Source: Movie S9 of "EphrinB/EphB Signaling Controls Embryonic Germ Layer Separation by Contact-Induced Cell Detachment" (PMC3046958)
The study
The authors work on Xenopus gastrula-stage embryos and ask how mesoderm and ectoderm stay separate tissues. They place mesoderm explants on a dissected ectodermal blastocoel roof (BCR), film the rebuilt boundary live, and test the roles of ephrinB/EphB signalling and of the GTPases RhoA and Rac.

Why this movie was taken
It is one of two time-lapse examples using probes for active GTPases. The mesoderm explant expresses GFP fused to the GTPase-binding domain of Rhotekin (spelled Rhothekin in the paper), a RhoA target (green); at low expression it is expected to accumulate where active, GTP-bound RhoA is concentrated. The BCR expresses mCherry (red), a membrane label. No knockdown or inhibitor is mentioned for this movie. Live confocal microscopy (spinning disc), single merged panel, 2 min between frames. The file opens with a text card. No clock or scale bar is visible in the frames supplied, and the scale is not given. The paper does not say what the yellow-orange granules are.

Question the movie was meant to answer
Where is the GFP probe in mesoderm cells next to the BCR, and does its distribution change over time in relation to cell behaviour at the boundary?

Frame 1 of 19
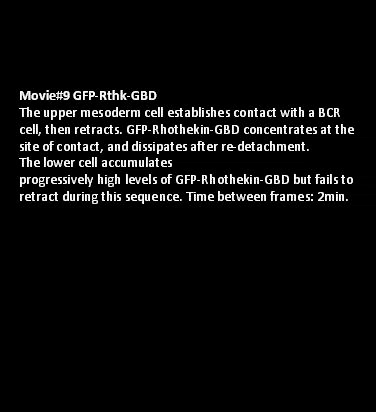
At the Xenopus gastrula, involuting mesoderm migrates along the inner face of the blastocoel roof, gripping the ectoderm for traction without mixing into it. Here that boundary is rebuilt by laying a mesoderm explant on a dissected roof. In other work on this tissue, ephrinB ligands on one cell meeting EphB receptors on the other trigger local repulsion; mesoderm cells attach, pull away and reattach in cycles. RhoA is a natural candidate for the pulling-away step, since GTP-bound RhoA activates ROCK and formins, driving actomyosin contraction at the cortex.

The mesoderm carries GFP fused to Rhotekin's GTPase-binding domain, which should gather wherever active RhoA is concentrated, while membrane mCherry outlines the roof cells. The probe reports enrichment rather than contraction itself, and cell thickness or membrane folding could also raise its signal locally.

No cells are visible yet, so the tissue's starting state cannot be judged: this frame is the authors' text card. It says that an upper mesoderm cell touches a roof cell, concentrates probe there, retracts and loses the signal, whereas a lower cell keeps accumulating probe without detaching. The coming frames must show whether enrichment follows contact and precedes retraction, and whether it is sufficient for release.

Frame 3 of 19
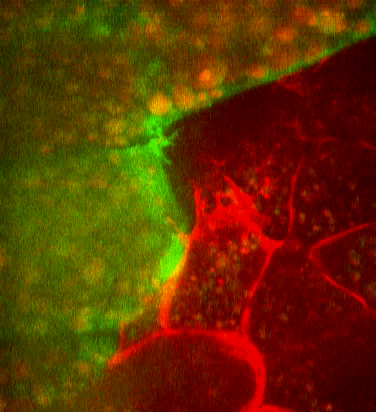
Three mesoderm cells face the roof here, parted from one another by thin dark gaps, and they start in different states. The middle one already touches a roof cell, and its Rhotekin probe is packed into a bright patch along part of that contact, roughly 2.5 times the level deeper in its cytoplasm. Enrichment in one stretch fits local RhoA activation where receptors meet ligands on the roof cell, although contact alone evidently does not load the whole interface evenly. Overlap with mCherry at the patch's edge, and a short roof filament lying over the mesoderm cell, suggest overlapping membranes. The lower cell also touches the roof but is only weakly enriched.

The coarsely granular upper cell, and the upper margin of the middle one, face the roof across a cleft. Where these two meet, short probe-rich spikes project into the cleft without visibly reaching the roof. So the probe can also be bright at a free edge, perhaps from active RhoA, or from folded membrane or a recent detachment. The roof cell carries a ragged, mCherry-rich sheet beside the cleft, probably a protrusion.

With three cells in view, which two the card means cannot be settled yet, and with no earlier tissue image neither accumulation nor retraction can be timed.

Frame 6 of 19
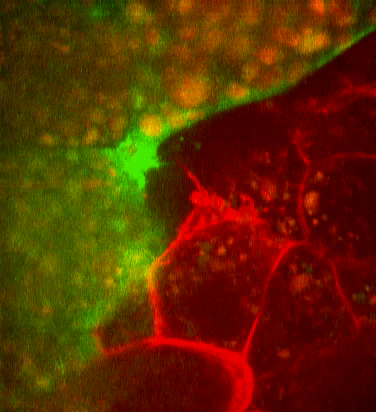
The middle mesoderm cell peels away from part of its roof contact, and its Rhotekin probe patch disappears first. The patch has faded to near-diffuse levels within 2 min, before most of the separation; over the next 4 min the cleft lengthens along the interface and the cell's free edge draws back farther than the roof shifts. That order fits a brief RhoA pulse whose contractile effect outlasts it, though earlier adhesion loss or roof-cell movement could also contribute. Release is partial: farther along, the cells still touch, and by 6 min probe is gathering again beside that remaining contact, although a granule there adds to the signal.

Meanwhile probe builds up where the middle and upper mesoderm cells meet at the cleft, from spikes to a dense mass that puts out a fresh spike. No roof contact is visible there, so active RhoA may persist or rise at a retracting edge, although bunched membrane could add signal. A roof-cell filament now points toward that site.

The lower cell, beyond its dark gap, keeps touching the roof and shows only a small, passing bright spot. The middle cell's behaviour therefore suits the card's retracting "upper" cell.

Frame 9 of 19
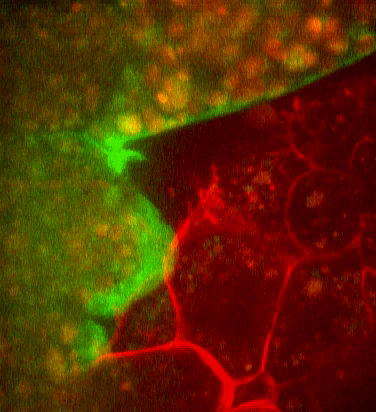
The middle mesoderm cell, still attached to the roof, goes through a second round of probe enrichment without letting go yet. Rhotekin probe is modest at the contact at first, then within the last 2 min fills a broad band beneath the cell's roof-facing margin. The band runs past the contact onto the free edge, so active RhoA, if that is what it reports, is not confined to where membranes touch; cell thickness could contribute.

The cell's front meanwhile bulges forward as the roof cell shifts away, so the two move together: the cell has either advanced or been pulled along by adhesion. RhoA activation is therefore not immediately followed by release.

The lower mesoderm cell brightens in the same 2 min and rounds up, and the gap between it and the middle cell opens into a clear notch beside the small roof cell. Neighbours may thus activate RhoA together, perhaps because both are loaded by the same roof movement.

The roof filament I noted collapsed within 2 min. New protrusions approached the mesoderm edge as the cleft briefly narrowed, then drew back as it reopened. The probe-rich mass between the middle and upper mesoderm cells persists, more compact and with a new spike, although visibly off the roof.

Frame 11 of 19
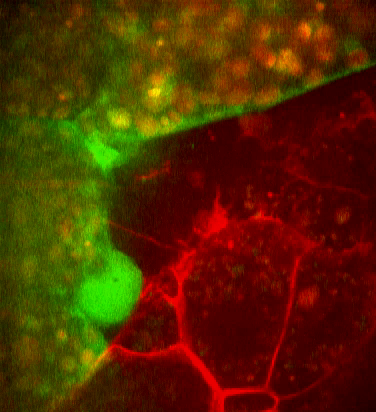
The middle mesoderm cell now lets go of the large roof cell, within 2 min of its probe band broadening, so enrichment preceded this release too. Unlike the first time, the signal does not fade first. It spreads from the marginal band through the rounded front, then 2 min later fills a smooth, bright, nearly granule-free lobe, while the cell edge above it sinks back. The lower cell is briefly bright and rounded as well, then dims while staying on the roof.

The lobe resembles a bleb, in which contractile pressure drives clear cytoplasm into detached membrane. RhoA-driven actomyosin could produce that, but in other work single ectoderm cells characteristically bleb whereas mesoderm cells do not [PMC5537356], so a broad, rounded protrusion is as likely. Its even filling could also simply reflect thick cytoplasm free of granules, which are probably yolk, so brightness here is weak evidence for active RhoA.

Separation is incomplete. Ragged roof-cell protrusions still meet the lobe's flank. A thin roof-cell thread already lay across the mesoderm cell's front as it let go; once that front sinks back, the thread is left spanning the cleft, only slightly longer. It is probably a filament still stuck to the mesoderm surface rather than new outgrowth. Between the mesoderm cells, the probe-rich mass loses its spike but persists.

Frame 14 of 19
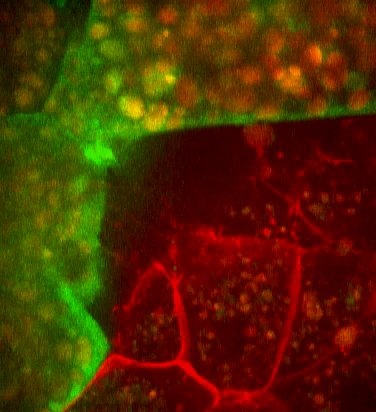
Two neighbouring mesoderm cells now behave differently. The lobed middle cell draws off the roof, losing much of its Rhotekin probe signal, while the lower cell beside it gains probe and stays attached. The lobe flattens within 2 min against the ragged protrusions of the small roof cell, bulges once more, then collapses with a wider cleft in front of it. That quick cycling could be bleb-like pulses of cortical contraction or a protrusion repeatedly extended and withdrawn, and some of the dimming could simply be the thick, granule-free cytoplasm thinning out.

In the attached cell, probe builds from a small wedge into a thick band that then stretches, thinner, along both its cleft-facing edge and its roof contact. Active RhoA, if reported faithfully, is thus not sufficient for release over about 4 min; adhesion there may hold against contraction. The lobed cell fits the card's "upper" cell and the attached one its "lower".

The roof cell's thread is gone, and its ragged protrusions shrink into a smoother margin.

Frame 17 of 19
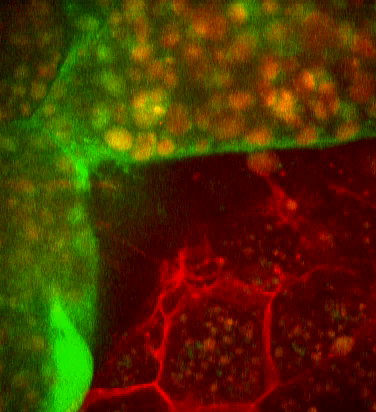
The two mesoderm cells diverge further: one touches the roof and lets go within about 4 min, while its neighbour accumulates Rhotekin probe and stays attached. The first cell pushes out a pointed front that meets ragged roof-cell protrusions, with only modest brightening along its rim, then withdraws to a straighter, dimmer edge 2 min later. A faint mCherry thread left in the cleft is probably a stretched tether. Release therefore does not require strong visible enrichment, although a brief RhoA pulse could fall between frames.

In the attached cell, the band swells steadily into a very bright, rounded, granule-free lobe, still touching the roof at its base. Sustained RhoA activity resisted by adhesion would fit, but yolk-free thickness probably adds signal.

The roof margin's smoothing was transient, since branched protrusions returned within 2 min. Between the mesoderm cells, the probe-rich mass sends spikes into the cleft, then shrinks to a narrow strip, so that site is also dynamic without visible roof contact.

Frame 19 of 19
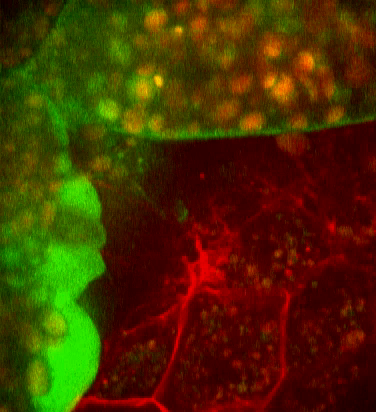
The middle mesoderm cell, off the roof, launches another fast cycle of extension and withdrawal. Within 2 min its dim, straight edge balloons into a smooth, probe-filled lobe that comes close to the small roof cell without clear contact, while its margin above the lobe sinks back. By 2 min later the lobe has pulled back, opening a notch beside the attached neighbour, and a new rounded bulge has pushed out above it. This shift of bulging along the edge looks bleb-like, though short-lived protrusions are not excluded. The Rhotekin probe has not faded with withdrawal this time: it stays bright in two blocks separated by a dimmer band, one of them filling the new bulge. Separate RhoA-active domains or bulges of unequal thickness could explain that pattern.

The probe-rich mass between the middle and upper mesoderm cells disappears within the first 2 min, and a slit opens between them, so that site too has relaxed or come apart. A faint probe-bearing fibre and fragment in the cleft may be stretched remnants.

The attached neighbour keeps its bright lobe and, at its base, its roof contact, while granules move into the lobe's rear. Over about 10 min, then, strong enrichment has not released it. The movie supports dynamic probe enrichment at the boundary, probably partly active RhoA, that often accompanies retraction. It does not show that RhoA causes release, and probe levels alone do not predict it.

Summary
In *Xenopus* gastrulae, mesoderm must grip the ectodermal roof without mixing into it. Other work on this tissue attributes this to ephrin/Eph signalling, which drives cycles of attachment and detachment through transient Rho GTPase activation (PMC4172438), with actomyosin contraction a plausible retraction step. Times here count from frame 3, the first tissue frame described.

Three mesoderm cells face the roof. At 0 min the middle one held Rhotekin probe in a patch at its roof contact. The patch faded within 2 min, and the cell peeled partly away by 6 min, when probe was already gathering again at the remaining contact; it spread into a broad band at 12 min. The cell separated from the large roof cell by 14 min, and a smooth, probe-filled lobe had formed by 16 min. Its front flattened against the small roof cell and bulged, then collapsed and dimmed by 22 min. It touched and released again by 28 min, and extended and withdrew once more by 32 min, this time staying bright. The lower cell brightened briefly at 12–14 min, dimmed, then from 18 min accumulated probe in a wedge, a band and finally a large lobe, yet kept its roof contact to the end. Roof cells repeatedly extended and withdrew protrusions.

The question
The probe is mostly diffuse in the cytoplasm, with changing enrichments at the roof-facing margin, both at contacts and on adjacent free edges. In the retracting middle cell, the card's "upper" cell, it fades before most of the first separation (frames 3–6), persists through the second (frames 9–11) and dims with withdrawal by frame 14. In frame 19 it stays bright after withdrawal. The lower cell gains probe without releasing (frames 12–19).

The movie answers partly: enrichment is dynamic and often accompanies retraction, but its timing varies and it does not predict release. Lobe thickness confounds brightness, the brightest areas approach the display ceiling, and there is no control fluorophore. Causation is not tested.

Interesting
First, the lobes are smooth, nearly granule-free and change within 2 min, which suggests blebs driven by cortical contraction. My confidence is low to moderate, because single mesoderm cells are reported not to bleb, unlike ectoderm (PMC5537356), and granule-free cytoplasm could fill the lobes with probe whatever RhoA is doing. Co-expressing an inert fluorophore for ratio imaging, with an F-actin marker and faster z-stacks, would separate these.

Second, a probe-rich mass sat where the middle and upper mesoderm cells meet at the cleft for about 28 min, sending out spikes without visible roof contact, then vanished within 2 min as a slit opened between the cells (frames 3–18). It could be RhoA activity at a mesoderm–mesoderm junction or free edge, or simply folded membrane. Repulsive signals do occur within mesoderm but normally do not detach its cells (PMC5537356). Confidence is low. A mesoderm membrane marker, a binding-dead probe and explants cultured without roof would help.

Third, roof cells sent protrusions towards the mesoderm. A thin mCherry thread already lay over the mesoderm cell's front at release (frame 10) and was left spanning the cleft as that front sank back (frame 11); another was left after the later release (frame 17). Ectoderm may actively probe the boundary, and adhesive tethers may resist separation. I am confident of the protrusions, but not that the threads bear tension. Labelled cadherin and laser cutting, watching for recoil, would test this.

